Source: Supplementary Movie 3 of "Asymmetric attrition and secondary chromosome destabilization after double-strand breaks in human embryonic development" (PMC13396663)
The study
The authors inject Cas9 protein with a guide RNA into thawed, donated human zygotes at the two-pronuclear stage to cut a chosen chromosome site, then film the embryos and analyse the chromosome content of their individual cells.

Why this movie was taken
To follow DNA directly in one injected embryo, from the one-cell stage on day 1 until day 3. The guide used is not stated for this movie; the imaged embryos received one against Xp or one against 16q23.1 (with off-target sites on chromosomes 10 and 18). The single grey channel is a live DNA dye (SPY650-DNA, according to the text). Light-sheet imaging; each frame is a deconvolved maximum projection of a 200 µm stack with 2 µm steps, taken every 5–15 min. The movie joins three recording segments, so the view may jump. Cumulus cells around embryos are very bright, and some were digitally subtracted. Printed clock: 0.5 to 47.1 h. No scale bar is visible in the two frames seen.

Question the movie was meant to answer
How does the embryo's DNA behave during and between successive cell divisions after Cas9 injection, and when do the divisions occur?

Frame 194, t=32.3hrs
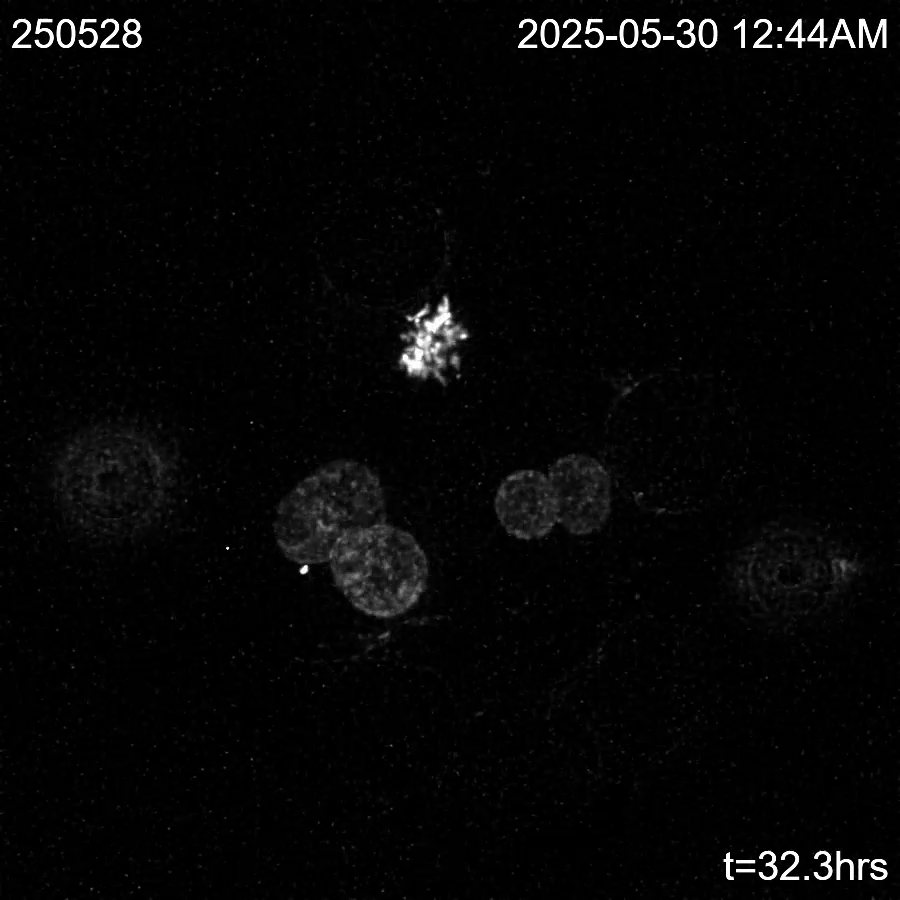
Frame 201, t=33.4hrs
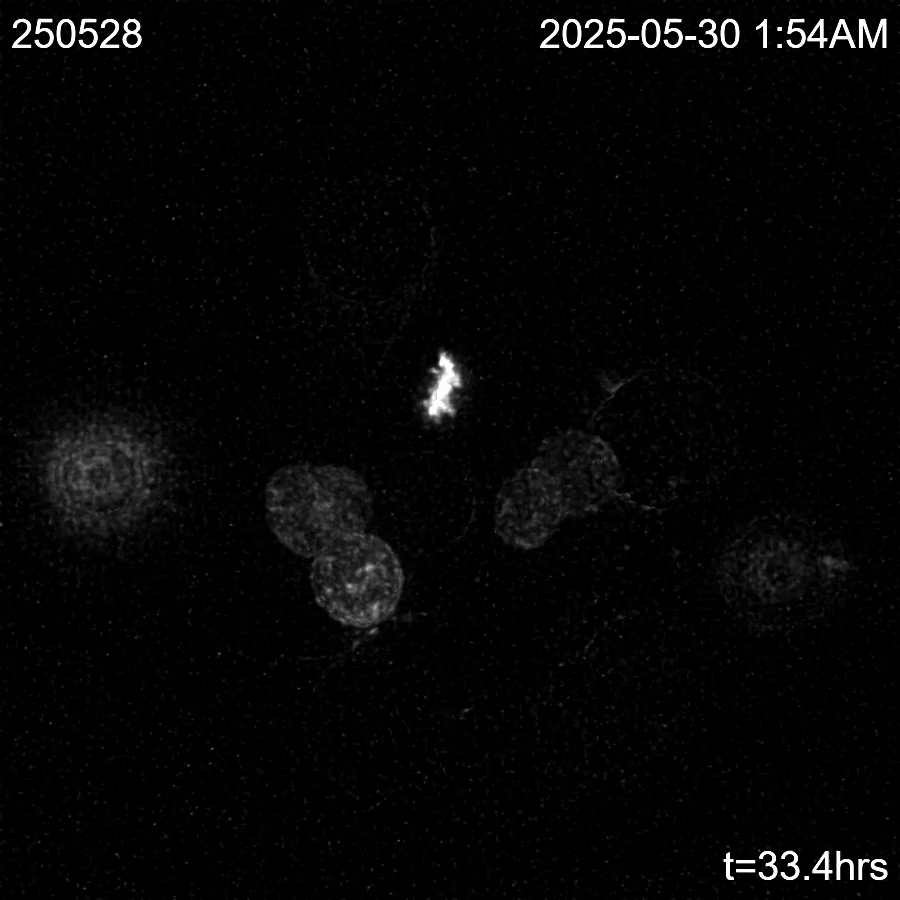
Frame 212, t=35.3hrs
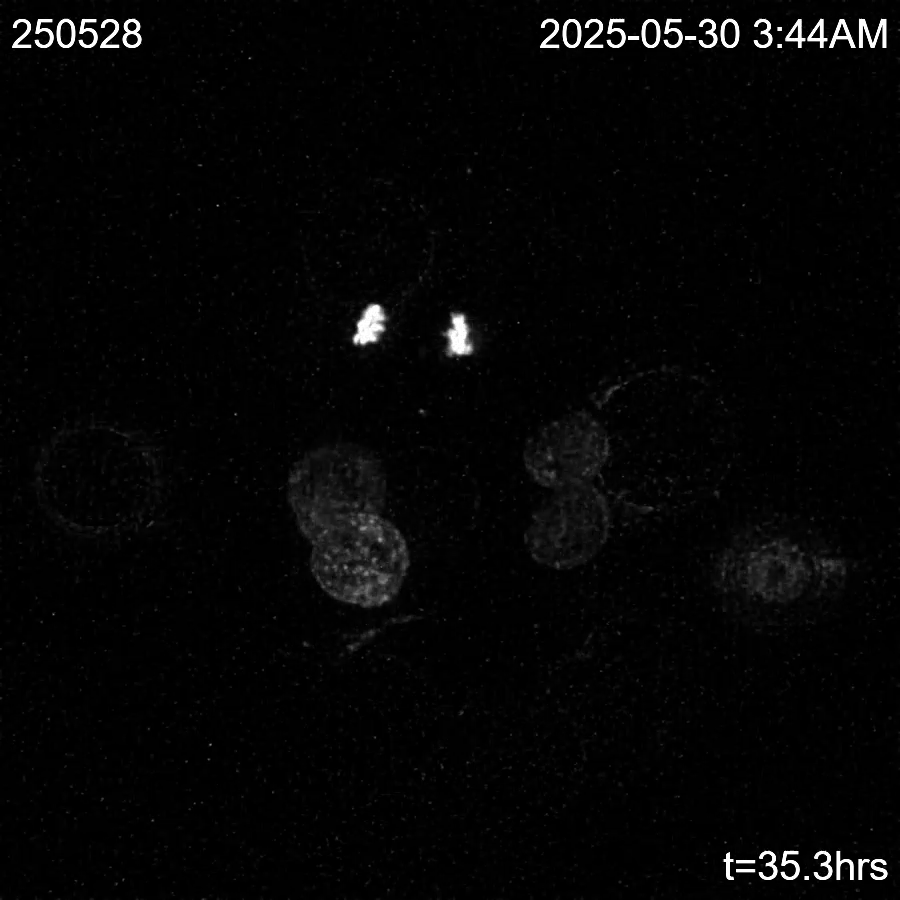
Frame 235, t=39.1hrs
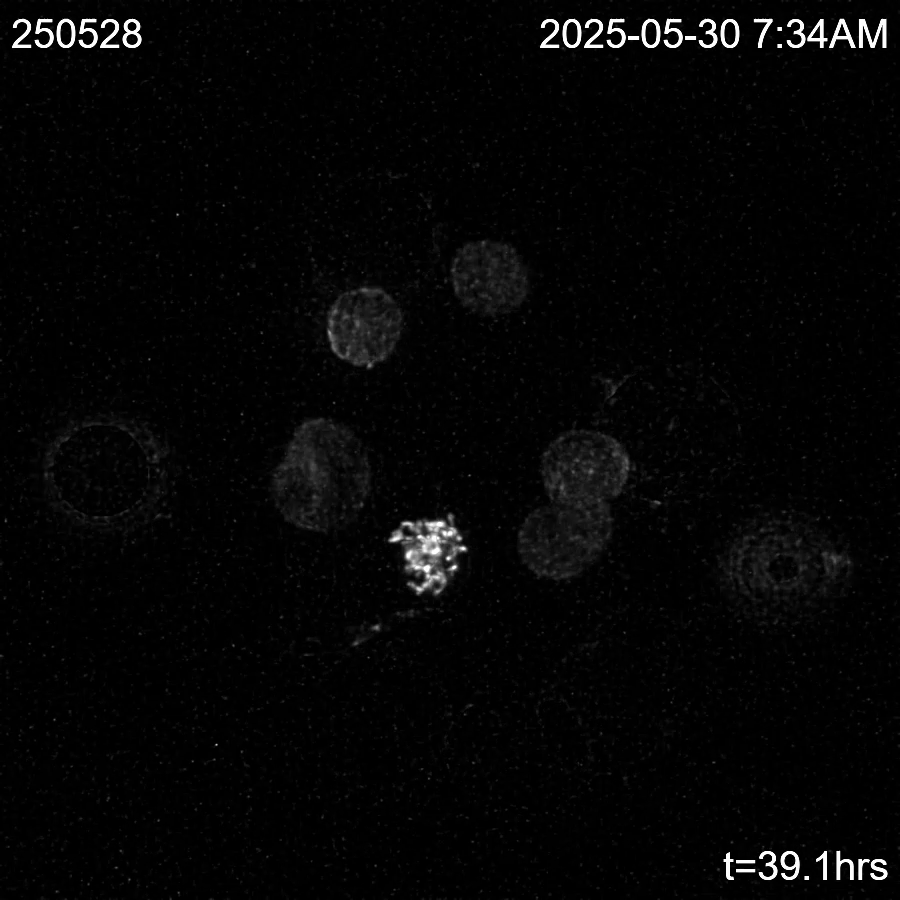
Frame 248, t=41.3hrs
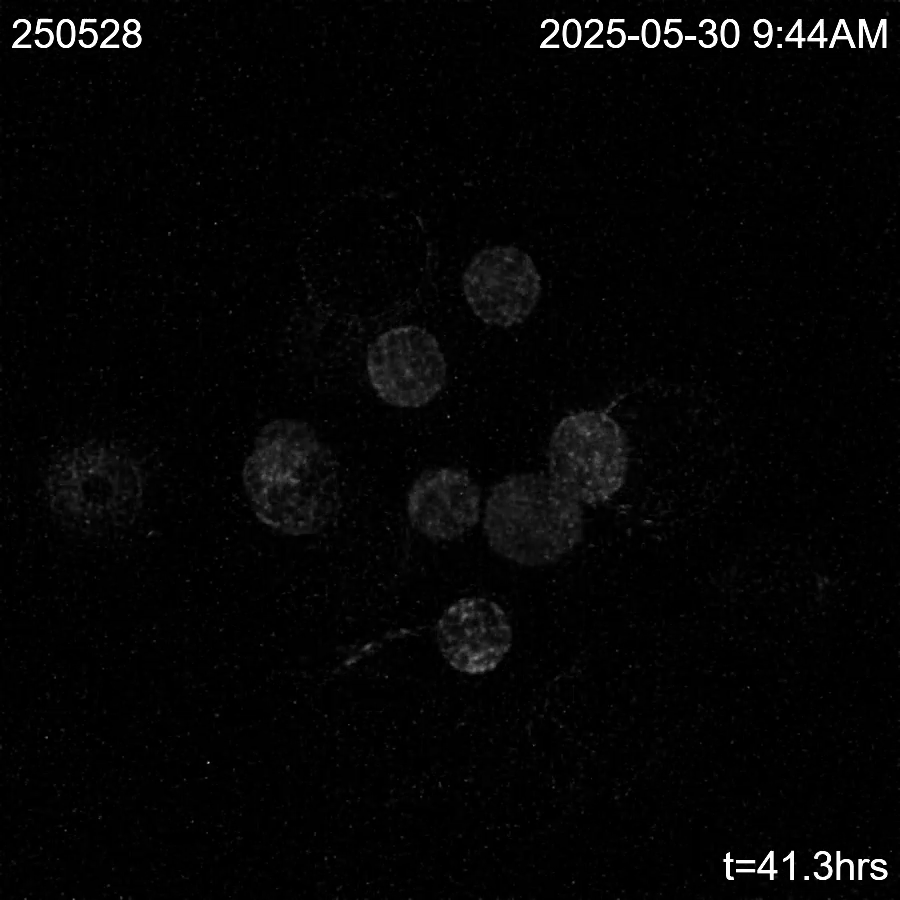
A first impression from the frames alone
The leading cell's daughters enter the fourth mitosis within minutes of each other, unlike other sister pairs: possible binucleate cell. Seen: one of these nuclei is a chromosome cluster by 46.9 h and the other is full of threads at 47.1 h. Other sister pairs were out of step by about an hour or more (second mitosis), about 2 h at envelope breakdown (leading cell and late sister), and over 4 h (younger pair). The two nuclei overlapped just after anaphase, moved apart around 36-38 h, then stayed in contact or close for most of the rest of the movie. Established: nuclei sharing one cytoplasm share mitotic kinase activity and usually enter mitosis nearly together. Inference: the leading cell may have failed cytokinesis at about 31.5 h, which would make this a seven-cell embryo with eight nuclei. Chance synchrony of two true sisters, or overlap in projection, is the simpler alternative.

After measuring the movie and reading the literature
Twin nuclei start dividing almost together: probably ordinary sisters
Two sister nuclei in one human embryo start condensing for their next division roughly half an hour apart, but the movie cannot show whether a membrane separates them, and because the authors report eight separately analysed cells they are most likely two ordinary neighbouring cells.

In this Cas9-injected human embryo, the cell that divides first in the third round leaves two nuclei that begin their fourth mitosis close together just as filming stops. Do they share one cytoplasm?

What cannot be tested comes first. No membrane is visible in the DNA projection, the movie ends before any spindle forms, and the table of cells per embryo was not available. Separation is therefore inferred, chiefly from the paper.

The closeness is real. Nucleus A is threaded at 46.8 h and a chromosome cluster at 46.9 h; B, still round and dim at 46.9 h, shows threads at 47.1-47.2 h. B reaches A's earlier condensation level two to three frames later, about 20-30 min, by hand-placed discs with partial overlap. B's envelope breakdown is not clearly seen, so the lag has no measured upper limit. The other 3 of 3 sister pairs in this embryo lie at least 0.8 h, about 1.8-2.9 h and 4.2 h apart.

Counts from Movies 3, 4 and 6 go partly against the ordinary reading: 0 of 9 other sister pairs has a proven lag of half an hour or less, though one is poorly bounded and none is from the fourth mitosis. Coincidence between separate cells does occur: one pair of distant non-sisters breaks down within the same 10 min, and one pair of distant sisters starts anaphase one frame apart.

Overlap proves little. A control pair overlaps through the third interphase and still enters mitosis about 1.5 h apart, giving the same image of a cluster beside an intact nucleus. Nor does the lag prove separation. One multinucleate control cell condenses in parallel, but the paper reports two nuclei condensing out of step within one cytoplasm.

The decisive support is the paper's own count: eight blastomeres with chromosome 16 breaks, plotted as four pairs. Panel M's two profiles differ; that they belong to this division is my inference from panel L. The authors name binucleate and hand-cut cells elsewhere and none here.

Unequal cycles and lasting contact of human sister blastomeres are established (PMC5081708). The best account is two ordinary sister cells, about 90%; a binucleate cell is about 7%. What remains new is the timing of one truncated pair, too little to claim.

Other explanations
Binucleate cell from failed cytokinesis at about 31.5 h, about 7%. For: smallest lag of 4 pairs in this embryo and 0 of 9 other sister pairs proven this close; frequent contact or overlap; staggered nuclei in one cytoplasm are known in this dataset. Against: eight profiles in the paper; overlap also occurs in a control pair timed 1.5 h apart; nuclei apart for long stretches, which a large cell would also allow. Not excluded, since one other binucleate cell was cut by hand between its nuclei, with that stated (Fig. 4D).

Separate cells still joined by a cytoplasmic bridge, about 3%. For: PMC5081708 attributes sister association to lasting bridges. Against: nothing in the movie shows one, and other sisters are 0.7 to 4.2 h apart.

Artefact only (A moving over B makes B look threaded): not likely as a full account, because B's part away from A rises from 37 to 93 in 95th percentile at frames 282-284 with threads visible. Part of the rise may still come from A. If it were so, the closeness itself would shrink and the binucleate reading with it.

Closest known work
PMC13396663 (source, opened): same embryo with eight blastomere profiles; another embryo with true cytokinesis failure. Does not mention the fourth-mitosis timing.
PMC5081708 (nearest outside paper, opened in passages): human blastomere genealogy by time-lapse to the 8-cell stage. Same: inequality of sister cell cycles and persistent sister contact. Differs: brightfield, no DNA, no Cas9; no fourth-mitosis sister lag found in the passages read. What is left as new: only the timing of this single pair, cut off by the movie end, which is too little to claim.
PMC7571684 (opened in passages): order of division from 8 to 16 cells in human embryos. Differs: cell fate, not sister timing.
PMC7618924 (opened in passages): light-sheet imaging of late human embryos; names cytokinesis failure and fusion as possible, and mitotic slippage as a further, origin of tetraploid cells. Differs: later stages.
PMC4074839 (search result only): multinucleation and cleavage anomalies by time-lapse.

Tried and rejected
Cell outlines by smoothing and averaging at high gain: only nuclei, vesicle-like rings and debris, no membrane; decides nothing.
Coefficient of variation as condensation measure: too noisy (B 0.36-0.62 before frame 282); 95th percentile used instead. No error estimate was made.
Stage lag as proof of separate cells: demoted, because the paper reports asynchronous nuclei in one cytoplasm and my shared-cytoplasm reference is one cell.
Chance synchrony of sisters as a common event: narrowed. NEBD lags of sister pairs, by eye: Movie 6 second mitosis about 0.8-1 h, third about 1.8 h (sisters by position) and 1.5 h; Movie 4 second about 0.2-2.1 h (gap in recording), third about 0.7 h and 2.2 h. None is proven within half an hour; the exact coincidences are one pair of non-sisters at NEBD and one sister pair at anaphase.
Movie 2 as a positive control: its binucleate cell is not followed into the next mitosis. Movie 5 too chaotic.

